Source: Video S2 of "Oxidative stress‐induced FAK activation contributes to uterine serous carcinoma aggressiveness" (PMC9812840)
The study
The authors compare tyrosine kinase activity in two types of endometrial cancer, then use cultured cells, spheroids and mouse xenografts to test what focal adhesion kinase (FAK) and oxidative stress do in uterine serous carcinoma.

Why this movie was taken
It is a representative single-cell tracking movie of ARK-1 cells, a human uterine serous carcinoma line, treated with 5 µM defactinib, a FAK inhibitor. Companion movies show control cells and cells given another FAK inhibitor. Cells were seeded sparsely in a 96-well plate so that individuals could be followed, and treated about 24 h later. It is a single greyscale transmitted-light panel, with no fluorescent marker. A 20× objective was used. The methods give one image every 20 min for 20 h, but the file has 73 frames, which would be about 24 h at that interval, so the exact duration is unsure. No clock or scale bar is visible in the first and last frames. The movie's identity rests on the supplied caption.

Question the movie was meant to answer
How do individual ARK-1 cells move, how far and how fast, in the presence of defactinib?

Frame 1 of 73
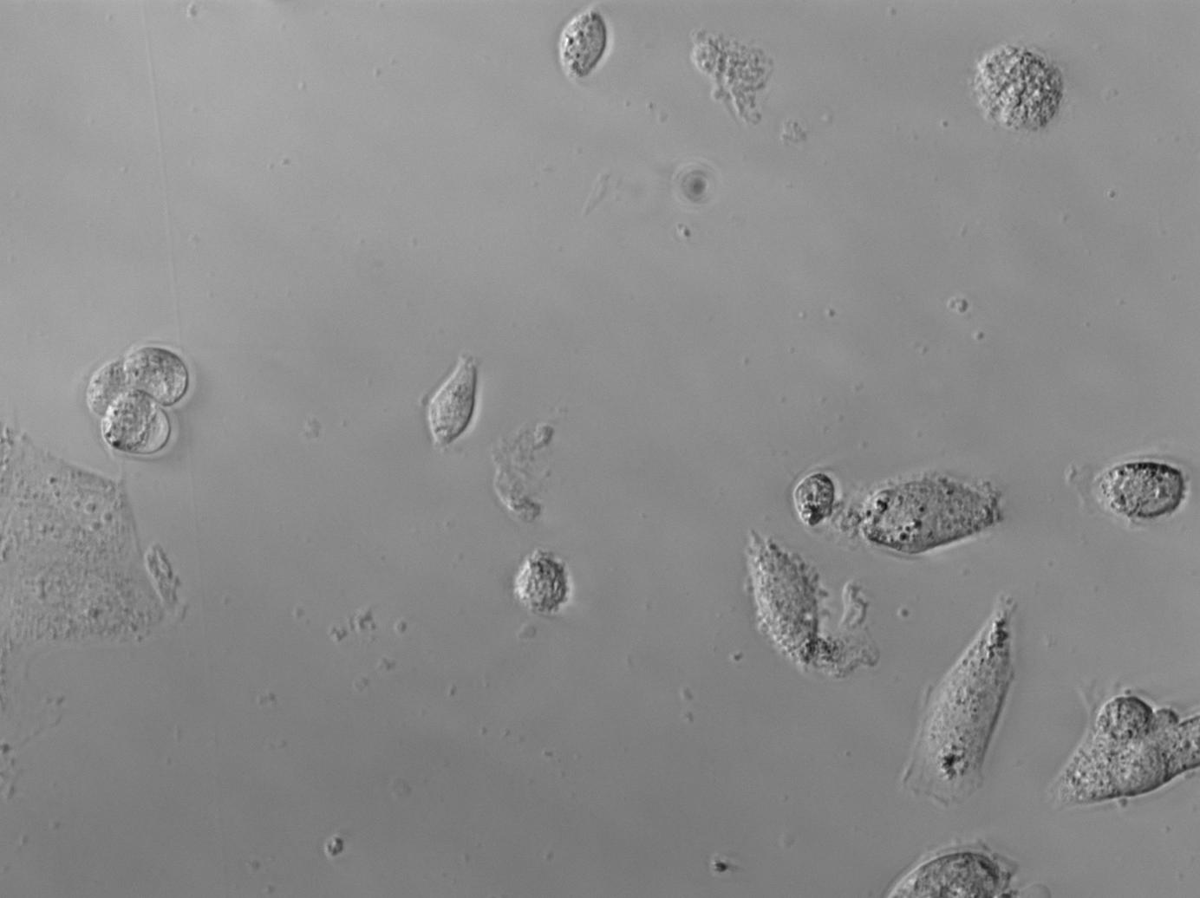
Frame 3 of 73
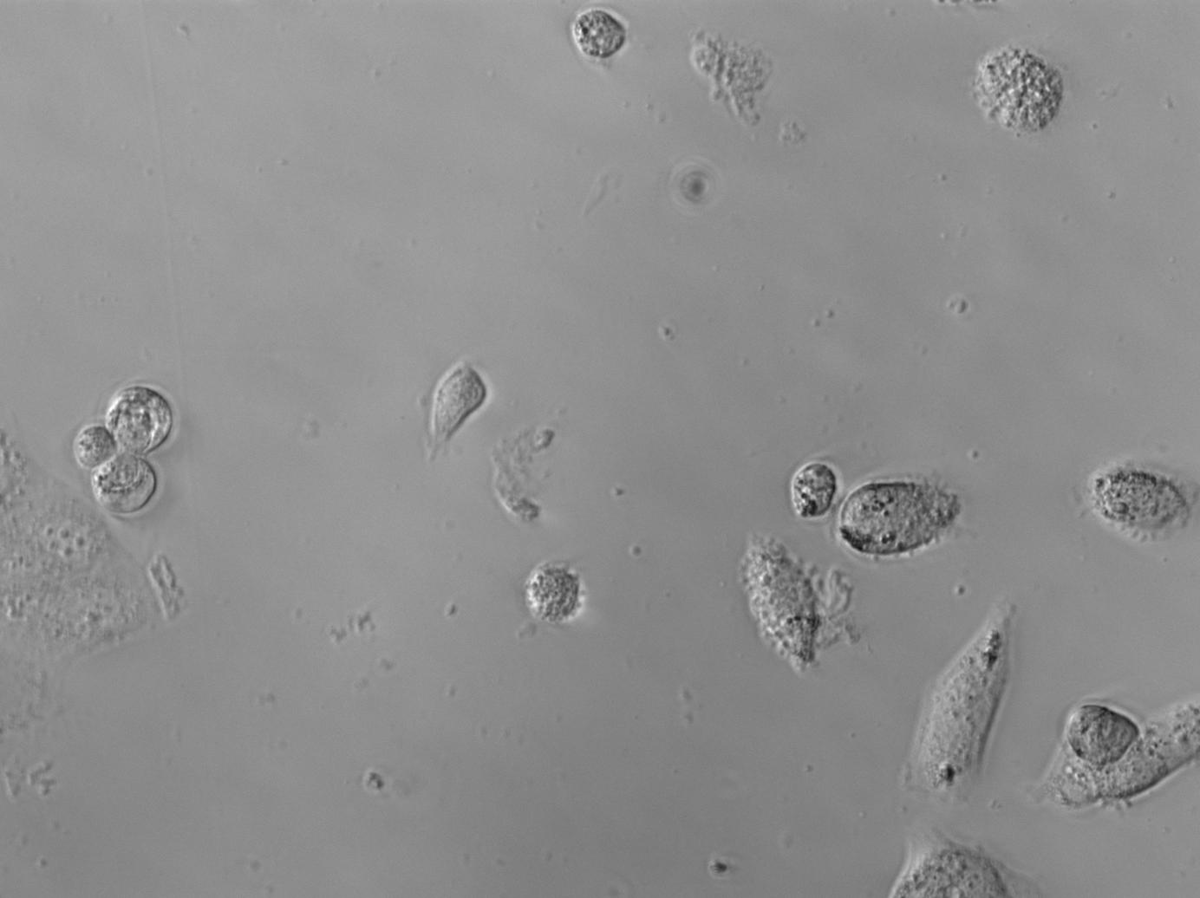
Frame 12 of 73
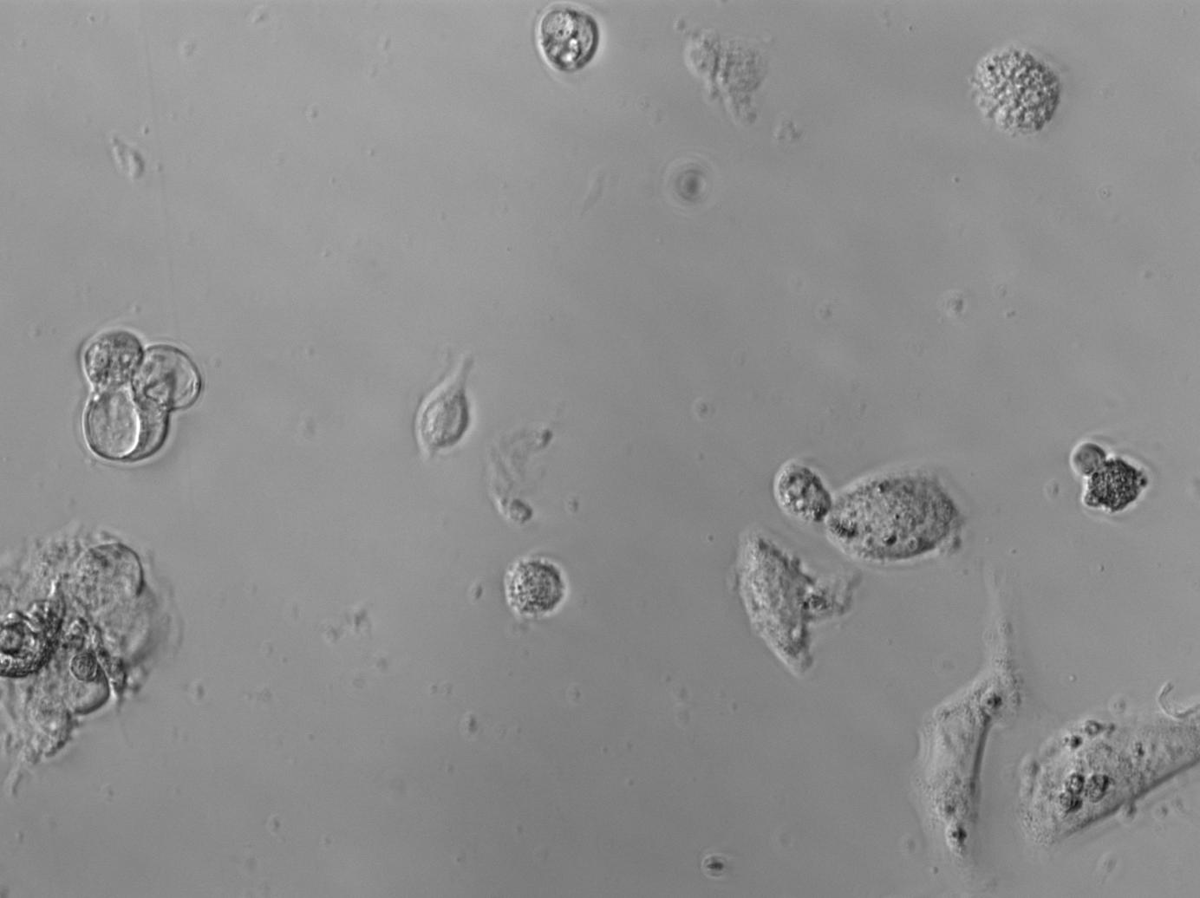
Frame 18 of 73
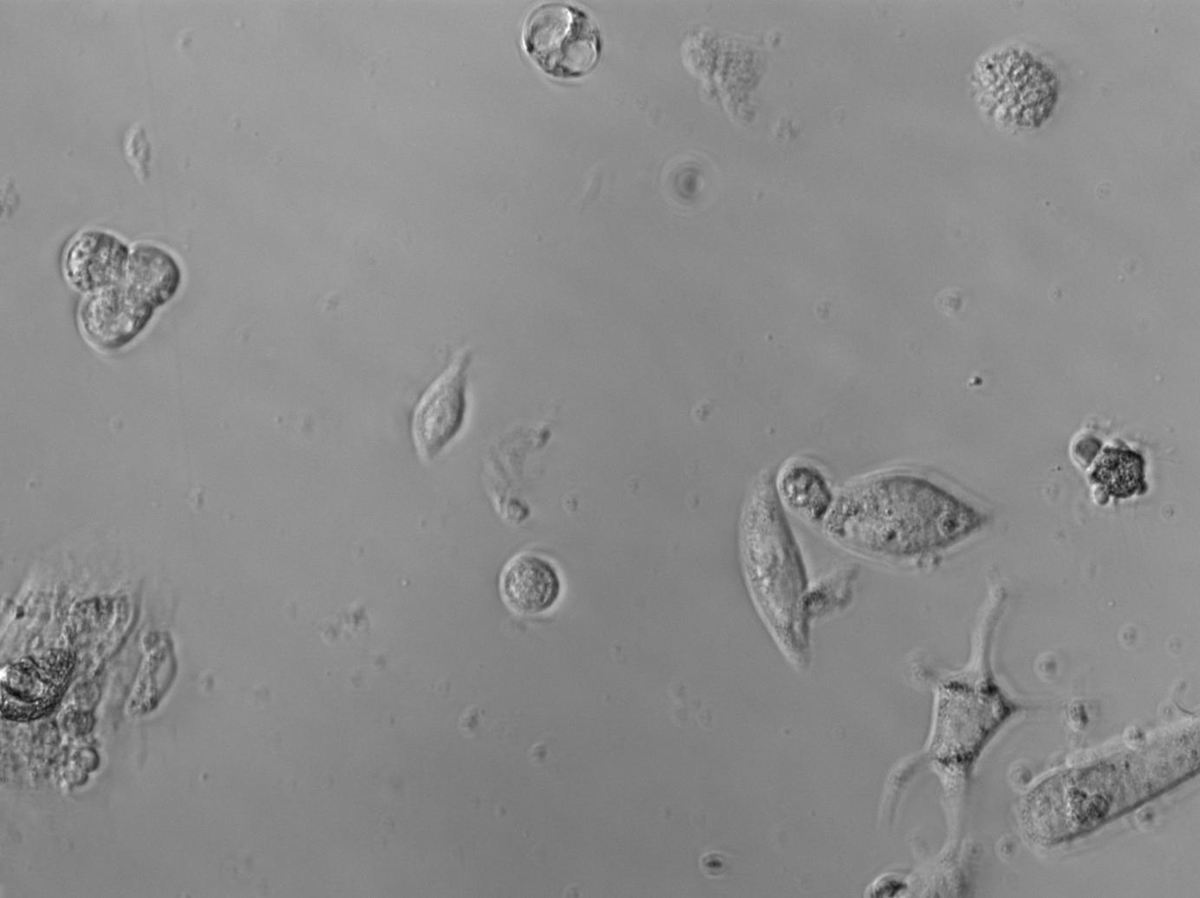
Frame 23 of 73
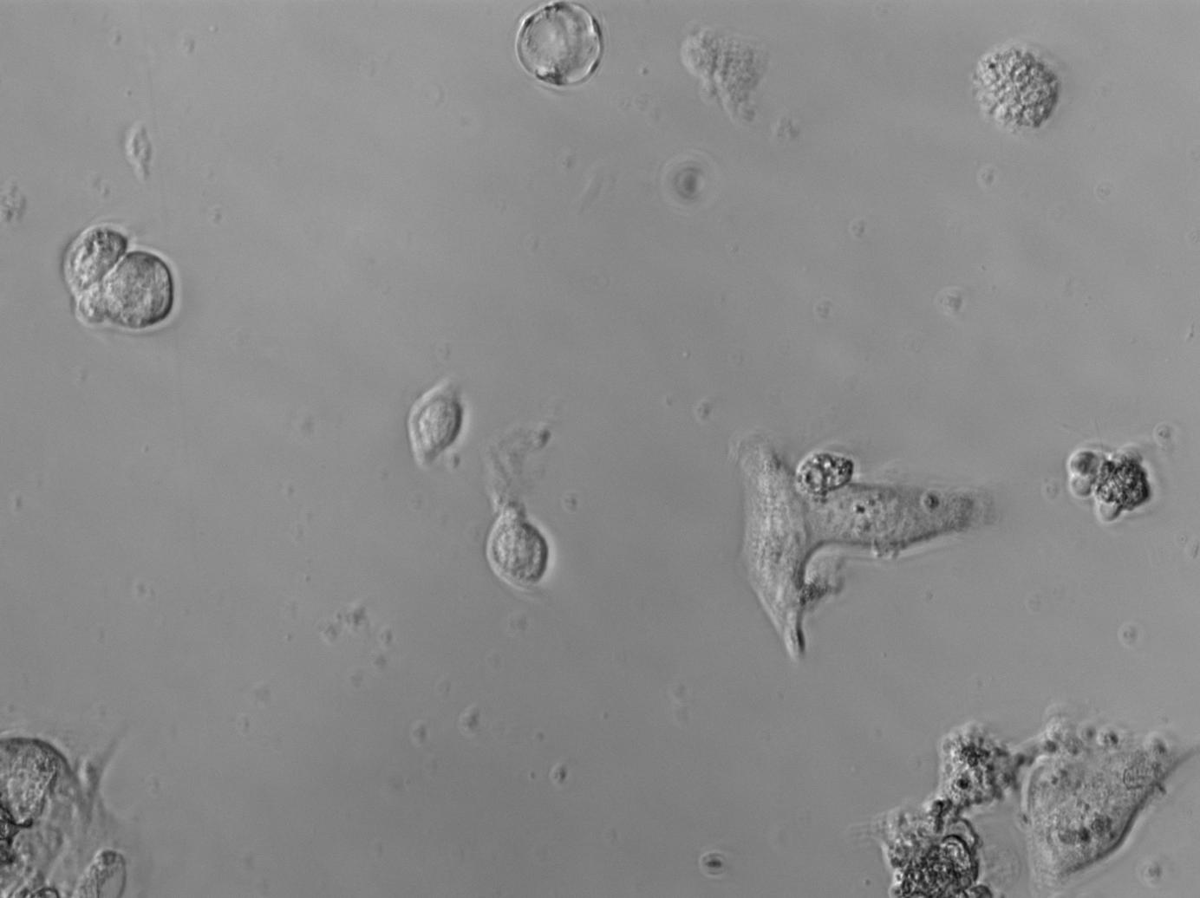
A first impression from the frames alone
A round cell fills with clear compartments, empties abruptly, refills, then apparently merges them. Frames: clear compartments grow through frame 23. The cell is then smaller and granular by frames 24-25. Two or three compartments rebuild by about frame 29, divided by thin Y-shaped cytoplasmic struts to about frame 35. The struts are gone by frame 40. A faint small body lies beside the cell in frame 25 and could be expelled material or passing debris. Inference: for a sphere, the noted diameter loss of about 15% would mean roughly 40% of its volume leaving in one or two frames. That suggests a fill-and-discharge cycle such as macropinocytic vacuoles emptying or giant bleb resorption, rather than one-way ballooning. Nothing in the background predicts a cycle, and the drug's role is unknown.

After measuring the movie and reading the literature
Cancer cell fills, empties, refills, then dies
In one film of uterine cancer cells given defactinib, one rounded cell filled with clear compartments, lost roughly half its apparent volume between two consecutive images, swelled back to its former size and ended as a still, pale shell.

What cannot be tested comes first. The movie has no dyes, one focal plane and about one image per 20 minutes. The route by which fluid left, the origin of the compartments and any role of defactinib are therefore untested. The companion movies were sampled, not counted, and an automatic search failed on the known example.

What is seen is one cell. It begins as a small spindle, rounds up by frame 7 and fills with clear compartments until only thin rims and wedges of cytoplasm remain at frames 22-23. One frame later it is small, dark and granular. Its dark-rim outline falls from 85.5 to 64.5 px, about 57% of the volume if spherical; outlines that include the halo give a 13-15% fall in diameter, so a third to three fifths is a fair range. A static cell shows no focus jump. Emptying is incomplete, since the cell remains larger than at frame 11. It then swells back to about 84-85 px by frames 36-37, with Y-shaped septa.

At frames 39-40 the septa vanish and the cell becomes a pale shell. Its contents still shift until about frame 54 and then stay almost unchanged, so it is very probably dead by 56, while the exact time of lysis is uncertain. The body beside it at frame 25 is probably debris.

The complete order is 1 cell with 1 emptying, so a repeating cycle is not shown. Two cells of a neighbouring three-cell cluster fill and lose clear compartments, but some of those spaces may be lumens or engulfed cells. In the 5 companion movies 0 similar events were noticed in sampled frames.

The first filling is most likely intracellular vacuoles, with a dark rim around them. The second is less sure: pale thin lobes and cusps at frames 30-39 fit giant blebs nearly as well. That counts against a simple vacuole fill-and-discharge cycle and lowers the probability of the novel reading to 0.2.

The source paper tracks nuclei and plots speed and distance; Figs 3, 5 and 6 and the supplement text do not report this. The nearest opened work shows that detached epithelial cells with disrupted actin make a giant, reversible, protective vacuole. Methuosis is coalescence followed by lysis, and discharge of giant vacuoles is known in acinar cells. What is left as new is the order in one cell: fill, shrink abruptly, refill, die. Fast imaging with fluid and integrity dyes, counted against vehicle, is the needed test.

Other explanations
1) Giant blebs retracting and re-forming: about 0.2 for the first filling, 0.45 for the second. For: pale thin lobes, rim cusps and the two-part outline at 30-39. Against: dark rim and near-circular outline at 13-21, Y-shaped septa; many-lobed blebbing in the 50 uM H2O2 movie (frames 14-18) looks different, but giant single blebs need not resemble it.
2) Focus, rolling or flattening: about 0.03 for the shrinkage. Against: static-cell sharpness, change of contents. The cell does rotate, so compartment number and fusion cannot be followed.
3) Transient membrane tear and resealing as the discharge route: about 0.2, not tested. Against: contrast is high at frame 24.
4) One-way swelling death: fits only frames 39-73.
5) Lumen or cell-in-cell rather than a vacuole: about 0.05 for the main cell (single spindle at frame 1, no division seen); quite possible, about 0.35, for the cluster cells, which weakens them as repeats.
6) Swap with a passing cell at 23-24: about 0.02; position shifts only a few px.

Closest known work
Nearest opened: PMC11542918 (eLife 2024; passages). Suspended MCF-10A cells with disrupted actin form vacuoles that enlarge and merge into one giant vacuole by a macropinocytosis-like process, which protects them; on reattachment it breaks up gradually. Same: detached epithelial cells, giant compartments, reversibility. Left as new: abrupt shrinkage, refilling and then death in one cell, without an added actin drug.
PMC4329815 (methuosis review; passages): vacuoles coalesce and the membrane fails; Ras-induced vacuoles did not regurgitate contents. Same: coalescence then lysis. Differs: one-way filling.
PMC6023832 (opened, abstract and introduction passages): giant endocytic vacuoles of acinar cells can rupture or exocytose contents. Same: precedent for discharge. Differs: secretory cell; no refilling in what I read.
Not opened, search openings only: PMC9944300 (giant vacuoles as inverse blebs); PMC6363943 and PMC7281094 (PF-573228 and senescence-like changes). No paper on vacuoles under FAK inhibitors appeared in checks or 31.

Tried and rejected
Focus jump and repeated frames; expelled body at 25. Automatic search for lucent compartments in all six movies found 0 hits even in the main movie, where they are obvious, so it failed its positive control and is not evidence of absence. Dark-rim circle fit and halo circle fit at frames 49-51 unreliable. A check rim hull unreliable on faint rims from 30 on. Candidate repeats looked at closely: PF-573228 round cell frames 44-58 (granular, no clear filling), control cell 20-21 (small clear spots, then lost from view), 50 uM H2O2 cell 13-21 (ordinary blebs), all; 100 uM H2O2 cell 18-29 (division). Ballooned cell at right edge of the main movie, 53-57: already ballooned, uninformative; lower-right rounding cell, 32-42: no abrupt emptying. First submission overstated vacuoles for the second filling; lowered after a check.

